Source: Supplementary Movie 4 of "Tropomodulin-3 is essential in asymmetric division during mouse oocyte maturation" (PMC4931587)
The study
The authors change the amount of Tmod3, a protein that caps the slow-growing (pointed) ends of actin filaments, in mouse oocytes maturing in culture, and examine cytoplasmic actin, spindle position and division.

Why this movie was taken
It follows actin over time in a knockdown oocyte, as the counterpart of Supplementary Movie 3 (control oocyte with the probe only). The oocyte was injected at the germinal-vesicle stage with double-stranded RNA against Tmod3 and RNA for UtrCH-GFP, which labels filamentous actin. Left: differential interference contrast (DIC); middle: UtrCH-GFP in grey; right: apparently the two merged, actin in green. Parts of neighbouring oocytes show at the edges. The printed clock runs from 120 to 670 min after NEBD (nuclear envelope breakdown); the stated frame interval is 10 min. Scale bar probably 20 µm (from the matching figure). The treatment is taken from the caption number and file order; no label in the frames confirms it.

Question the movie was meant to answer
How does the level of filamentous actin in the cytoplasm behave over time in an oocyte injected with Tmod3 double-stranded RNA?

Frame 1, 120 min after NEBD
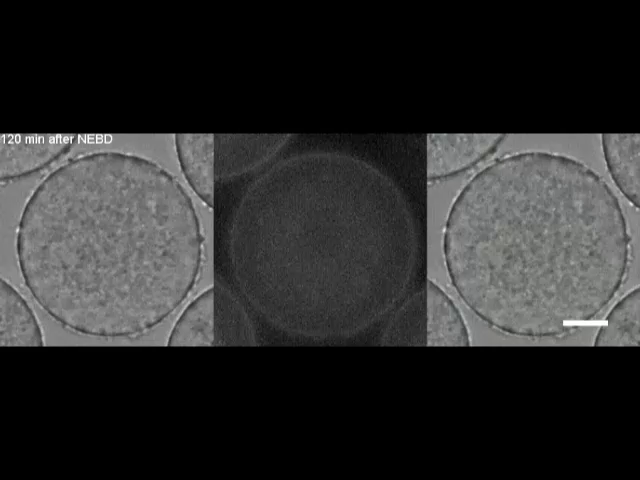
The cell is a mouse oocyte in meiosis I, two hours past nuclear envelope breakdown, when oocytes are normally assembling a spindle near the centre. From other work, formin-2 and Spire nucleate a cytoplasmic actin mesh, partly from vesicles, while a denser actin layer underlies the plasma membrane. The mesh helps carry the spindle to the cortex, so that division pinches off a small polar body and leaves the egg most of the cytoplasm. Tmod3 caps filament pointed ends, where subunits are readily lost, and so should stabilise the mesh. Double-stranded RNA against Tmod3, the presumed treatment here, tests whether the mesh can be maintained with less of that cap.

The oocyte is still round and undivided, with evenly granular cytoplasm and no polar body. UtrCH-GFP reports a thin, weak cortical layer and a faint cytoplasmic haze without resolved filaments. The haze has one gap: a small zone just off the centre is roughly a tenth dimmer than the cytoplasm around it, only just above the noise. It probably marks the forming spindle, which starts as a ball of microtubules around the chromosomes (PMC8077531). Unbound probe and autofluorescence contribute to the haze, and UtrCH-GFP may still be accumulating from its injected RNA, so dimness alone cannot be credited to Tmod3 loss; the change over time, compared with the control, will be more informative.

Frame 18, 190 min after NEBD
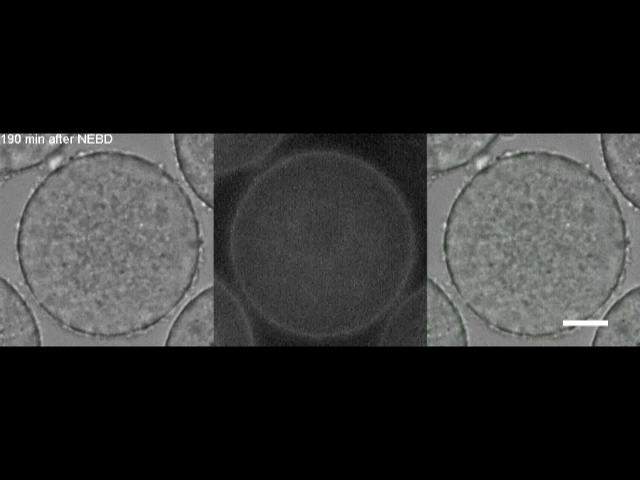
The oocyte remains in meiosis I without any visible step toward division: it stays round and no polar body forms. UtrCH-GFP rises gradually, by about 8% in the cytoplasm and 11% in the cortex above the medium, so that the cortical actin layer stands out more clearly around the cell. No cytoplasmic filaments are resolved.

The faint dim zone just off the centre stays in the same place throughout, with slightly stronger UtrCH-GFP around it, although the granules show no matching boundary in DIC. Its persistence makes noise unlikely and fits a spindle still assembling inside a shell of actin, as the cage described around spindles in other mouse oocytes (PMC8077531); neither chromosomes nor microtubules are labelled, so this is an inference.

The overall rise could be mesh building up during meiosis I. But UtrCH-GFP still being translated from its injected RNA would also brighten both compartments together, and nothing here separates the two. At least there is no sign of actin being lost over these 70 minutes. If Tmod3 is depleted, any defect would have to be a mesh that builds too little or fails later, which needs the control for comparison.

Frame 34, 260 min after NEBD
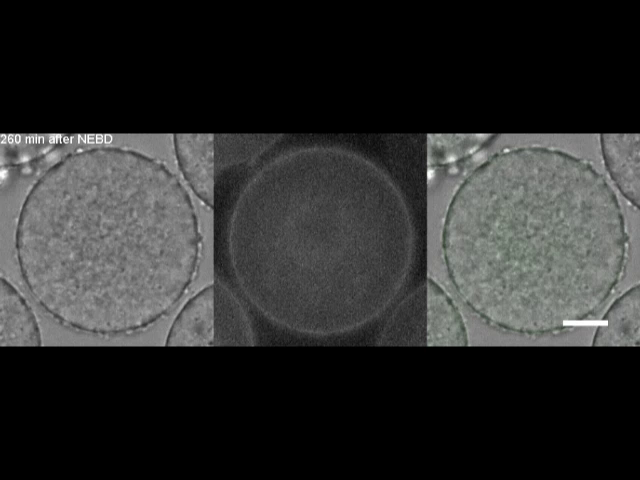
The oocyte is still in meiosis I and stays round, with no flattening, protrusion or polar body. In other mouse oocytes the microtubule ball becomes a bipolar spindle about 3.6 hours after NEBD, with wide variation (PMC8077531), and migration begins from about four hours (PMC6168559), so this oocyte is at the usual start of spindle movement.

UtrCH-GFP keeps rising at a similar gentle pace, by another 8% or so in the cytoplasm and about 15% in the cortex, with no collapse of actin and no resolved filaments. The rise is strongest in the inner cytoplasm, where from about 200 min a brighter ring, roughly 12 µm in radius, stands out more clearly around the dim core. That is probably actin, or actin-bearing vesicles, gathering around the spindle, with the mesh partly excluded from the spindle itself. The core remains round and close to the centre, so the spindle, if this is it, has neither visibly lengthened in this plane nor moved. Neither the chromosomes nor the spindle are labelled, and continued probe synthesis could still explain the overall rise.

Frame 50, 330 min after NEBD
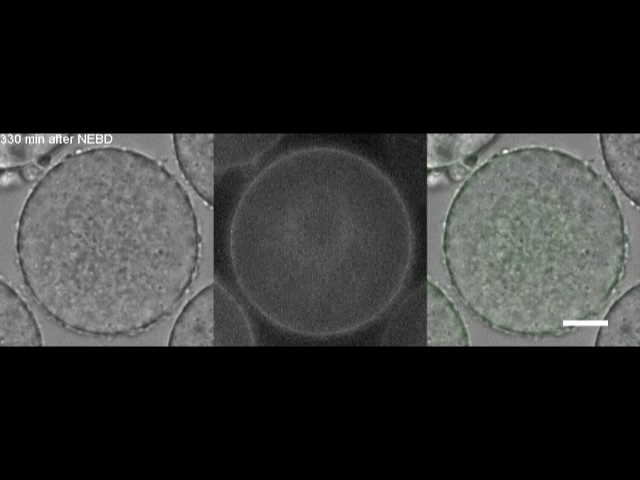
The oocyte is still in meiosis I and undivided, but its interior is more clearly organised. The UtrCH-GFP ring sharpens around the dim core, which falls to about 15% below its surroundings, and toward the end of the interval the core may begin to lengthen. It probably marks the spindle region, with actin or actin-bearing vesicles gathered around it; in other mouse oocytes short actin bundles form from vesicles at the spindle edge and mitochondria surround that layer (PMC6959240), so organelles could also shape the probe's distribution.

The core lies about 4 µm from the centre and does not move toward the cortex. In other mouse oocytes the spindle migrates between about four and seven hours after NEBD (PMC6168559), so at five and a half hours a centred spindle may be late but is not yet clearly abnormal. In the control movie the equivalent zone has already become a long, narrow strip flanked by two actin bands by this time. Here it is shorter and rounder, which could mean a slower spindle or one lying partly end-on to this plane.

Cytoplasmic and cortical UtrCH-GFP rise slightly. If Tmod3 is depleted, actin can still organise around the spindle region.

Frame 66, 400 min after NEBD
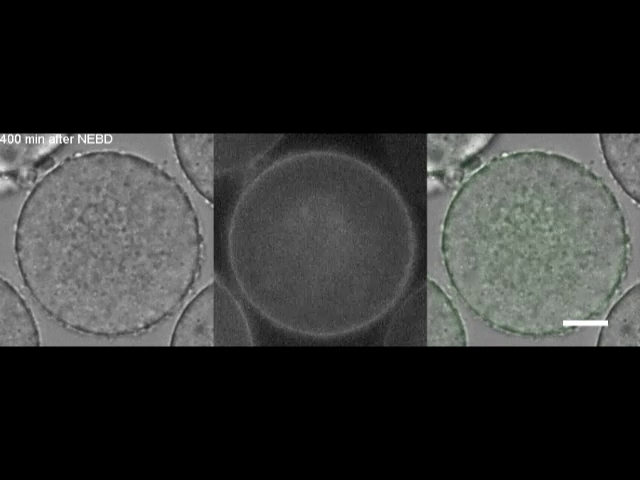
The oocyte remains in meiosis I and undivided, but its interior reorganises. The dim core inside the UtrCH-GFP ring lengthens and narrows, from roughly 21 by 12 µm at 340 min to a slit about 10 µm wide at 360 min and 7 µm at 370 min, flanked by two brighter bands; it fills in by 380–390 min. A diffuse brighter cloud replaces it, briefly about 7 µm off-centre at 390–400 min, with coarser granules in the same region.

A slit between two actin bands resembles the spindle zone of the control movie, so the core was probably the spindle, seen here becoming elongated or turning side-on. Its disappearance suggests the spindle then turned or left this optical section, or that actin-rich cytoplasm closed over it. Without labelled chromosomes these cannot be told apart, and the cloud's offset is not proof of migration. The cortex shows no bulge or local thickening of actin that would mark an arriving spindle.

UtrCH-GFP also rises again, by about 9% in the cytoplasm, 13% in the cortex and 14% in the centre, so actin is being redistributed on top of a continuing gain that may be filaments, new probe or both.

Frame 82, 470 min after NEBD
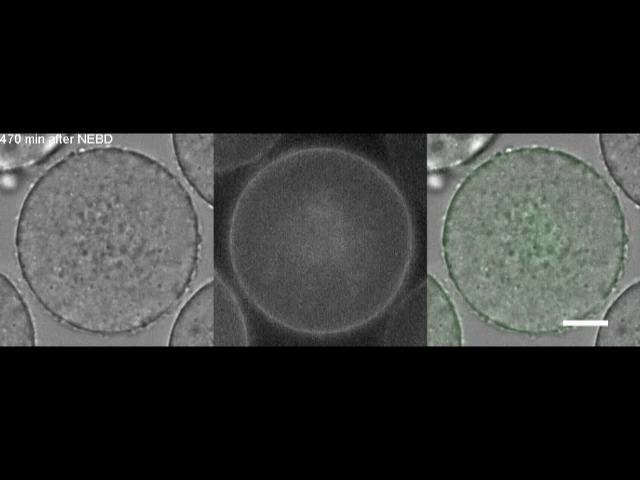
The oocyte is still in meiosis I and undivided, and its interior keeps the arrangement it had reached rather than moving it outward. The diffuse UtrCH-GFP cloud persists and becomes more concentrated: the cell centre brightens by about 10% while the outer cytoplasm hardly changes. Coarse granules in the same region become most prominent between 440 and 470 min, which suggests an organelle-rich zone that actin or its vesicles share. The offset seen at 400 min has shrunk to about 3 µm, so it gives no support to migration.

In other mouse oocytes the spindle reaches the cortex between about four and seven hours after NEBD, and the polar body follows at seven to nine (PMC6168559). In the control movie the actin bands flanking the spindle zone already extend to the cortex at this time. Here no bulge, flattening or actin thickening appears along the cortex. That would fit a spindle that moves late or poorly because the mesh is weak, but an unlabelled spindle outside this optical section could also be missed.

Cortical UtrCH-GFP stays nearly steady, so actin is not visibly collapsing.

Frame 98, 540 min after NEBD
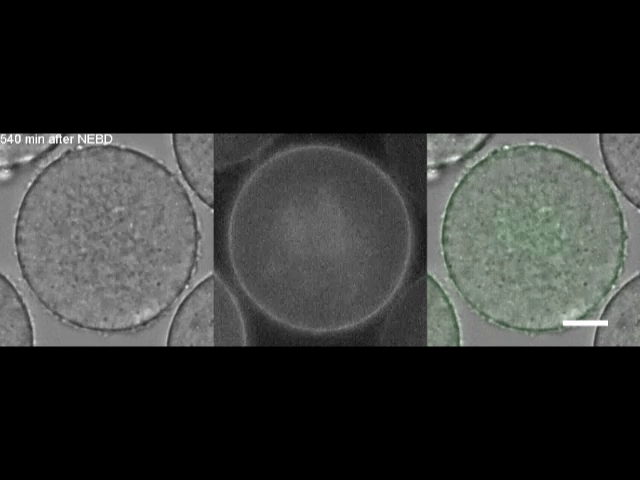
The oocyte remains undivided at nine hours after NEBD, about the time by which other mouse oocytes have usually extruded a polar body (PMC6168559). The central UtrCH-GFP cloud persists: it broadens at about 490–520 min, briefly into an arch, and then contracts a little, staying in the inner cytoplasm throughout. The coarse granules that share this zone keep rearranging and look finer from about 520 min, so the organelles there are still moving, or different ones are entering the optical section. Neither change shows a spindle travelling outward.

A small, bright, irregular area beside the plasma membrane becomes conspicuous in DIC at 540 min, on the side away from the cloud's slight offset. It could be an early surface change or material just outside focus; without a clear thickening of UtrCH-GFP or a bulge, it cannot be called polar body formation.

UtrCH-GFP continues its slow rise, by about 5% or 6% in both cytoplasm and cortex. Whatever Tmod3 depletion has done, filaments are not visibly being lost here. A sparse mesh too weak to move the spindle well remains possible, but brightness cannot decide it while new probe may still be accumulating.

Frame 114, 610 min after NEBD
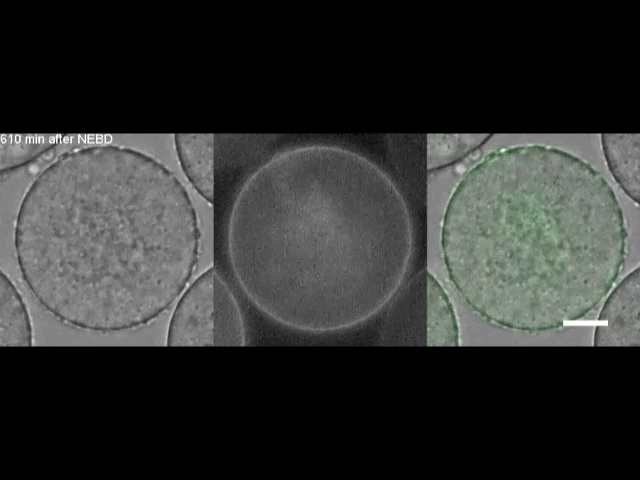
The oocyte is still undivided more than ten hours after NEBD, but its actin now changes locally at the cortex. From 560 to 600 min UtrCH-GFP becomes about 20–30% stronger along roughly 30 µm of cortex facing a neighbouring oocyte, and has largely faded by 610 min. Beneath it, from 570 to 600 min, two actin bands reach outward from the central cloud on either side of a dimmer pocket about 13 µm across; by 610 min one broad band remains.

That pocket between two bands resembles the spindle zone of the control movie, so a spindle end may have come close to this cortex; in other mouse oocytes chromatin near the cortex locally activates Arp2/3 and builds actin there (PMC6959240). The control oocyte starts to push out its polar body at nearly the same time, about 580 min, but no bulge or furrow forms here. Contact is the main alternative: the neighbour touches this arc and its own cortex may add to the signal. Contact alone would not readily explain the inner bands.

The cloud stays in the inner cytoplasm, and the coarse granules return from about 600 min. UtrCH-GFP rises by a further 9% or so in the cytoplasm. The bright area beside the membrane at 540 min fades by about 590 min without a protrusion, so it was not early polar body formation.

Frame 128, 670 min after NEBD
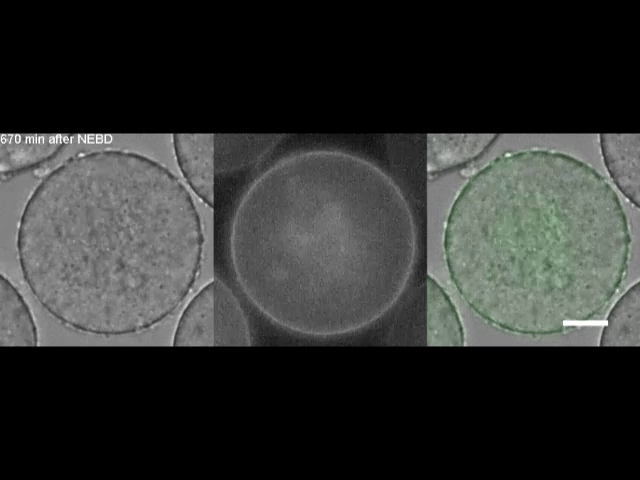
The oocyte ends the movie undivided, more than eleven hours after NEBD. The UtrCH-GFP cloud stays in the inner cytoplasm and by 670 min lies slightly closer to the middle and looks patchier. The granules sharing that zone become finer again after about 620 min, so the organelle cluster may be loosening.

The altered arc of cortex returns to the level of the rest by 640 min, with no bulge or furrow. One actin band beneath it persists to 670 min, while the pocket beside it is no longer distinct. If a spindle end did come near here, it did not lead to division; small round bodies between this arc and the neighbouring oocyte keep contact as an alternative.

Across the movie, UtrCH-GFP rises about 1.7-fold in the cytoplasm, twofold in the centre and twofold in the cortex above the medium, and is still rising at the end. The mesh therefore does not collapse, but probe synthesis could produce much of this. The control oocyte has an obvious polar body by 600 min, and other mouse oocytes usually divide seven to nine hours after NEBD (PMC6168559). The missing polar body fits failed or delayed spindle migration or division, though spindle arrest, poor culture or a polar body outside this plane could also explain it.

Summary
In meiosis I, a mouse oocyte uses a cytoplasmic actin mesh to help move its spindle to the cortex, where a small polar body is pinched off. Tmod3 caps filament pointed ends and should slow subunit loss, so depletion is expected to thin the mesh.

UtrCH-GFP was faint at 120 min and rose through every interval to 670 min, about 1.7-fold in the cytoplasm and twofold in the cell centre and cortex above the medium. A dim core just off the centre, probably the spindle region, was present from the start; a brighter actin ring sharpened around it, and at about 340–370 min it lengthened into a slit between two bands. It filled in by 380–390 min, leaving a central cloud that shared its zone with coarse granules and stayed in the inner cytoplasm. At 560–600 min one arc of cortex brightened by about 20–30% over two actin bands flanking a dim pocket; this faded without a bulge, furrow or polar body. That fits failed or delayed spindle migration or division, although no spindle was labelled.

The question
The movie answers this partly. Cytoplasmic UtrCH-GFP rises slowly and does not fall: relative to 120 min it is about 1.2 times at 260 and 330 min, 1.3 at 400, 1.45 at 540 and 1.7 at 670. Two neighbouring oocytes hardly brighten, so this is not a general drift in display. One is nearly as bright as this oocyte was at 120 min, so part of the starting haze is probably autofluorescence and the true rise may be larger. This argues against progressive actin collapse, but not for more filaments, because translation of the injected probe RNA could produce the same rise. The movie's caption describes a slow or impaired increase compared with control. In the control movie the centre does gain faster at first, about 1.6-fold by 330 min against 1.3-fold here. But that is one oocyte per condition, with different display scaling and unknown probe levels, so neither a thinner mesh nor Tmod3 loss itself is shown. Organisation differs more plainly: the control's spindle zone becomes a strip between actin bands by about 220 min, its bands extend to the cortex by about 400 min, and it begins to extrude a polar body at about 580 min.

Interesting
First, the dim core within a brighter ring is round until about 330 min, lengthens, then disappears under a cloud overlapping the granules. Its lengthening comes later than in the control, so bipolar spindle assembly may be delayed, or the spindle may have been seen end-on and then turned. I am confident of the change, but not of its cause. Labelling chromosomes, microtubules and Rab11a vesicles in z-stacks would test it, with untargeted GFP to check whether organelles simply shape the probe's distribution.

Second, the cortical brightening and paired bands at 560–600 min coincide with the control's polar body extrusion. A spindle end may have approached the cortex without completing division. Contact with the neighbour, and the small round bodies seen between the two oocytes at about 150–430 min and again from 590 min, are an alternative. Confidence is low; z-stacks with DNA and microtubule labels, in an isolated oocyte, would decide.

Third, the cortical actin layer stays continuous and becomes clearer. If Tmod3 is depleted, cortical filaments may need it less than the mesh does, or residual protein may suffice; in oocytes lacking Spire1 and Spire2 the mesh is lost while cortical actin stays intact (PMC3128265). Confidence is low, since probe synthesis also brightens the cortex. Phalloidin staining with Tmod3 immunostaining, in control and knockdown oocytes, would test it.

